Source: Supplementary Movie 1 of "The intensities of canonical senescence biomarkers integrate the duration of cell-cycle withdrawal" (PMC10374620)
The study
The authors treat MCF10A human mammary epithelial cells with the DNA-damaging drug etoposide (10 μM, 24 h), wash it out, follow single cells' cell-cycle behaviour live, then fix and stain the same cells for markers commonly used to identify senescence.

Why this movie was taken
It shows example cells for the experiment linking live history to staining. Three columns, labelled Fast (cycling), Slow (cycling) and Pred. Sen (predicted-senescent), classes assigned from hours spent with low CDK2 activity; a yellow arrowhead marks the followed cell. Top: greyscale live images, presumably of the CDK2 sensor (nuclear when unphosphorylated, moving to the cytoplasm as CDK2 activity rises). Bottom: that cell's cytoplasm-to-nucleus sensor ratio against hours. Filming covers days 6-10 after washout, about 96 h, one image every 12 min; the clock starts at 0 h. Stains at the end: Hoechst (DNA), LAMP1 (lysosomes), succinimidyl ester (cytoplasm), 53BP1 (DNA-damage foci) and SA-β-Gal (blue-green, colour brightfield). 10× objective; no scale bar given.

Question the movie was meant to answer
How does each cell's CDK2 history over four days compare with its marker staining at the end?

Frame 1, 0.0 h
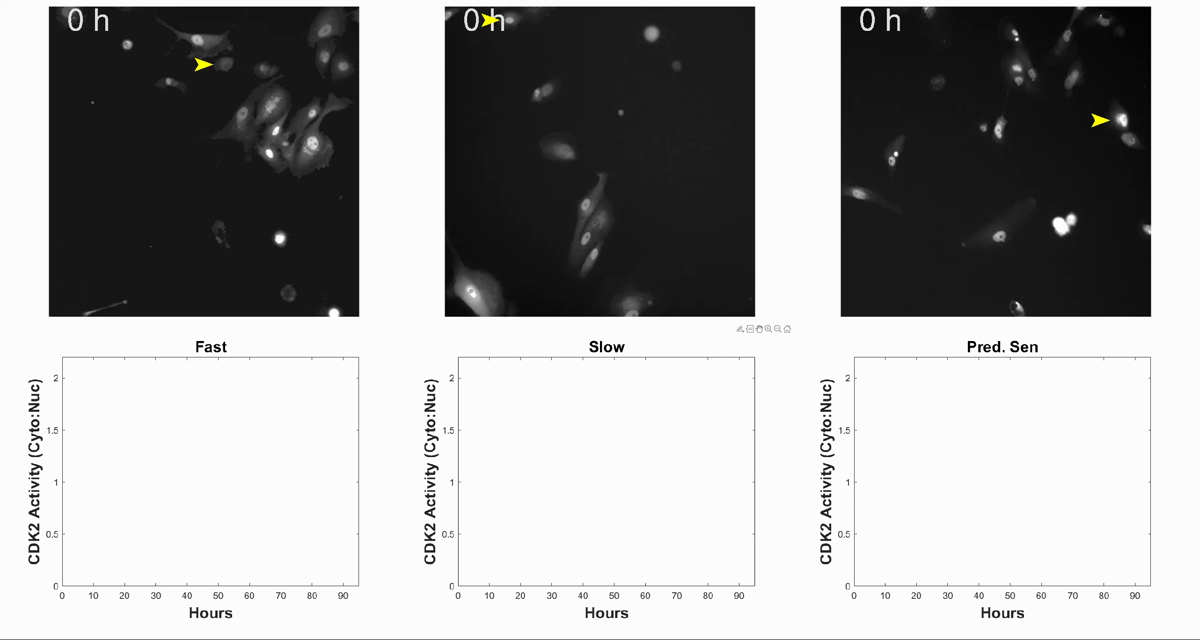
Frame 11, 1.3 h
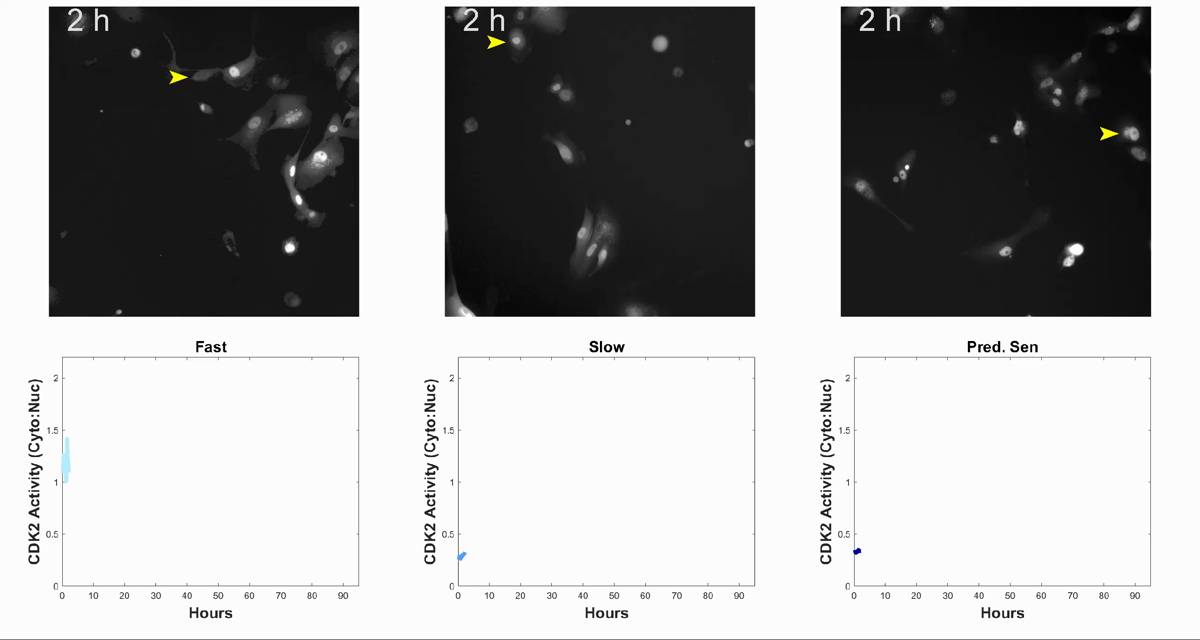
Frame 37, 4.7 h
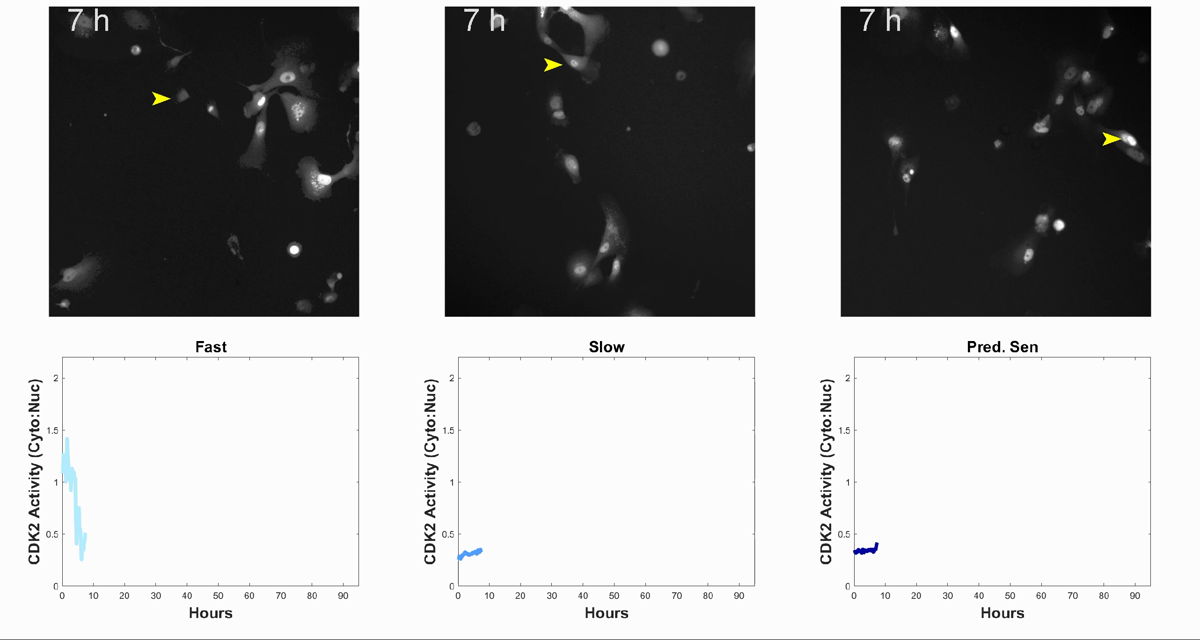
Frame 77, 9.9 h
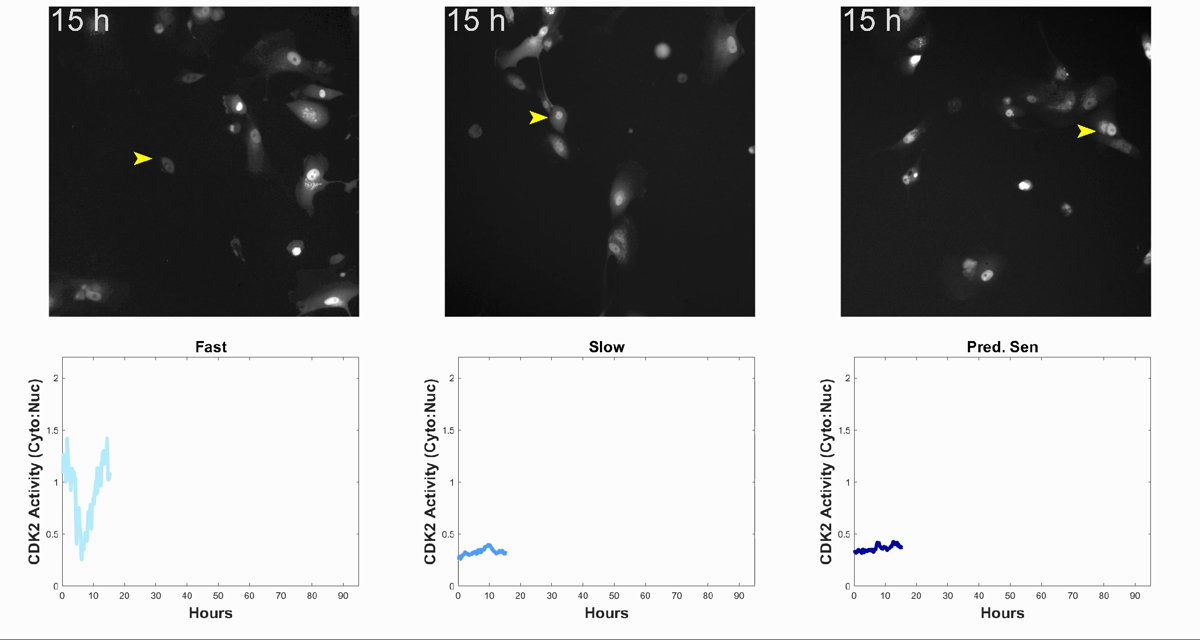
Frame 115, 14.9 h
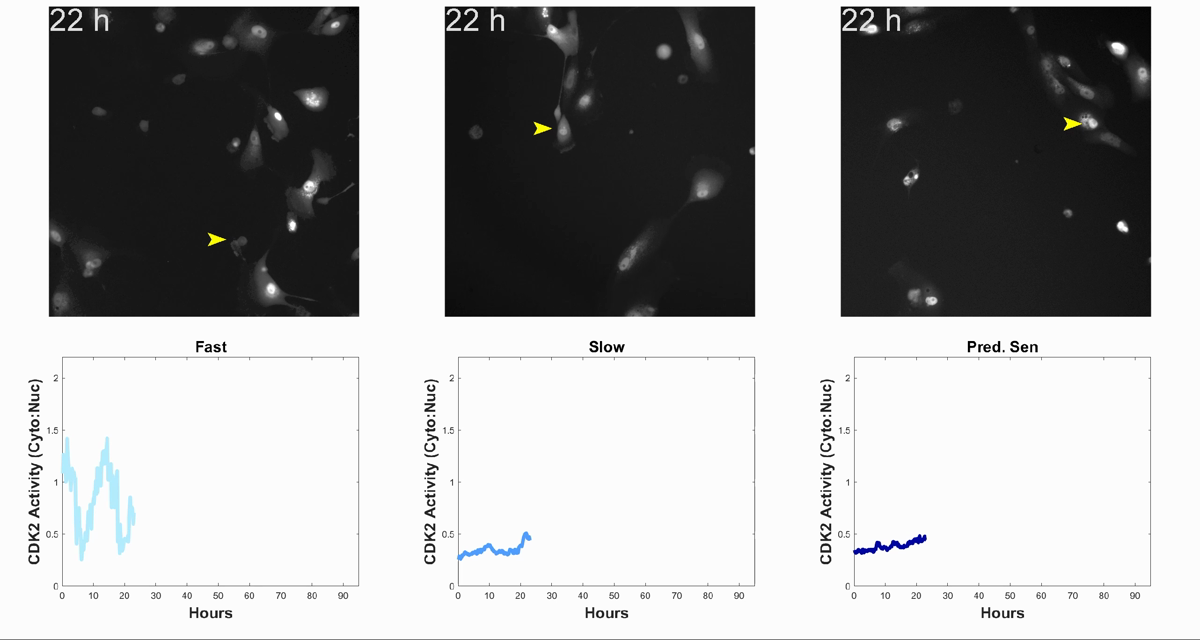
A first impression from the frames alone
A compact, nearly immobile neighbour keeps a small bright sphere beside a dark hole for days, as if it had engulfed something. Seen: at the start a small, very bright sphere sits against this cell's nucleus, and another small body passes nearby in the first hours. From about 12 h on the movie's clock a dark gap lies beside bright structures, and this arrangement persists to 95 h. Hoechst shows only one small oval nucleus. LAMP1 is as bright as in the followed cell and outlines dark holes, while SA-β-Gal is almost absent and 53BP1 is very faint. Known from other work: chemotherapy-treated and senescent cells can engulf neighbours or cell remains, and LAMP1 coats the resulting vacuoles. Inference: the high LAMP1 may reflect long-term digestion of engulfed material and not senescence, which would explain the marker mismatch. If so, LAMP1 would have a false-positive source. A nuclear fold, an inert vacuole or a body lying on top of the cell could look the same at 10×.

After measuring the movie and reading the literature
Arrested cell carries bright body for four days
One non-dividing, drug-damaged breast cell holds a bright sphere without detectable DNA beside its nucleus for about 95 hours and ends with strong lysosome staining but little senescence-enzyme colour; where the sphere came from was not filmed, and the lysosome signal is what the cell's long arrest would predict.

The claim that engulfed material made LAMP1 a false senescence signal is not supported. Entry of the body was never filmed, its cause cannot be tested with one cell, and the one available test of the false-positive idea came out against it.

Six to ten days after etoposide, one isolated cell carries a bright sphere beside its nucleus from the first frame to the last, about 95 h. The sphere dims from roughly 286 to 145 grey levels, with early clipping. At the end it has no detectable DNA (6 against 200 in the nucleus), is protein-rich, and is a deep LAMP1 gap: 83, where the lowest of 46 other interior cytoplasm pixels is 233. That favours a body inside the cytoplasm, though without a z-stack this remains an inference.

A separate dark space appears at about 4.8-5.2 h, widens and later shrinks. It lies outside the nucleus. It makes a shallower LAMP1 dip, 174, with no resolved rim. The pale body that passes in the first hours touches the cell, leaves, and fades outside it. An old engulfed fragment is the leading origin at about 45%; a self-made inclusion or a surface-stuck fragment remain open.

The marker mismatch is real in this image. Across three ring widths the cell is 2nd-3rd of 83 for LAMP1 and 30th-34th for SA-β-Gal, in fields where the two correlate (rho 0.79-0.87). Several measurements weaken its meaning. The cell's CDK2 sensor ratio is below 0.8 in 239 of 239 sampled frames, so it appears predicted-senescent by the paper's rule and high LAMP1 agrees with its history; this ring measure lacks a cycling positive control. The cell is also 3rd-5th for protein stain, and LAMP1 relative to protein ranks only 8th-10th. Other LAMP1-high cells also have weak SA-β-Gal: 6 of 27, 4 of 25 or 1 of 19 including this one, depending on ring width. A matching bright body with a LAMP1 gap was clear in only 1 of 25 LAMP1-high cells, and another cell with bright bodies is strongly SA-β-Gal positive.

The paper shows LAMP1 rising with arrest, overlapping SA-β-Gal distributions, and LAMP1-positive cells of differing SA-β-Gal. It does not mention inclusions. The nearest work opened reports engulfing senescent MCF7 cells with long-lived vacuoles and raised β-galactosidase. What is left here is one unexplained cell with weak SA-β-Gal. Two-colour mixing, confocal LAMP1 and arrest-matched cells with and without inclusions would be needed.

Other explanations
1. Self-made inclusion (sensor aggregate or giant autolysosome), about 30%. For: no DNA, persistence, raised autophagic flux reported after etoposide, red proteins may survive in lysosomes (abstract only). Against: already complete as one smooth sphere at 0 h. The sensor colour in this movie is not stated.
2. Fragment stuck to the cell surface, about 20%. For: early co-movement is mostly whole-field shift, no z-stack. Against: deep LAMP1 gap; retained through fixation and washing.
3. Micronucleus or nuclear fold, under 5%: Hoechst 6 against 200.
4. Dark space is a nucleolus, under 3%: it lies outside the nucleus, whose own nucleolus is visible.
5. For the marker mismatch: arrest plus thickness gives high LAMP1, and SA-β-Gal varies between cells. This is preferred over cargo digestion. Supp. Fig. 9a shows LAMP1-positive cells with weaker and stronger SA-β-Gal, so mismatch exists without any inclusion being invoked. A fault of the colour stain in this one cell is also possible.

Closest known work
Nearest, opened: PMC10669708. Doxorubicin-senescent MCF7 cells engulf neighbours, degrade them over 48 h in a vacuole that then looks empty for 12-15 h and shrinks over about 15 h. Same: damaged breast cell with a long-lived dark space. Differs: engulfment was followed there; here no entry is seen, the body lasts about 95 h, and SA-β-Gal is weak while their cell-in-cell structures had raised β-galactosidase.
PMC9632905 (opened, passages): steps of engulfment by senescent tumour cells with pHrodo-marked degradation; tumour lines and live prey.
PMC6695441 (opened, passages): all 21 normal cell lines tested take up necrotic cells, so uptake by a non-tumour cell is ordinary.
Not opened: PMC3022573 (mammary efferocytosis), PMC10787830 (entosis and LAMP1), PMC3931630 (mCherry in lysosomes).
Left as new: only the combination in 1 cell of a roughly four-day body, high LAMP1 and weak SA-β-Gal. No paper found makes the cargo-to-LAMP1 marker claim.

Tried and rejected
Capture of the passing pale sphere: it leaves and fades outside this cell. Micronucleus and nucleolus: rejected by Hoechst and position. Co-movement as proof of internalisation: rejected because the field shifts early; phase correlation of the field was unreliable. LAMP1 rim: not resolved. LAMP1 as a false positive: came out against (239 of 239 frames below 0.8). LAMP1 as exceptional: weakened by NHS normalisation. Search for repeats among 25 LAMP1-high cells: no second clear case by eye, though several have touching round bodies or many bright granules. One bright-body cell with strong SA-β-Gal (sen 983,175) goes against a link between bodies and weak SA-β-Gal. Frozen live frames from about 479 on excluded.

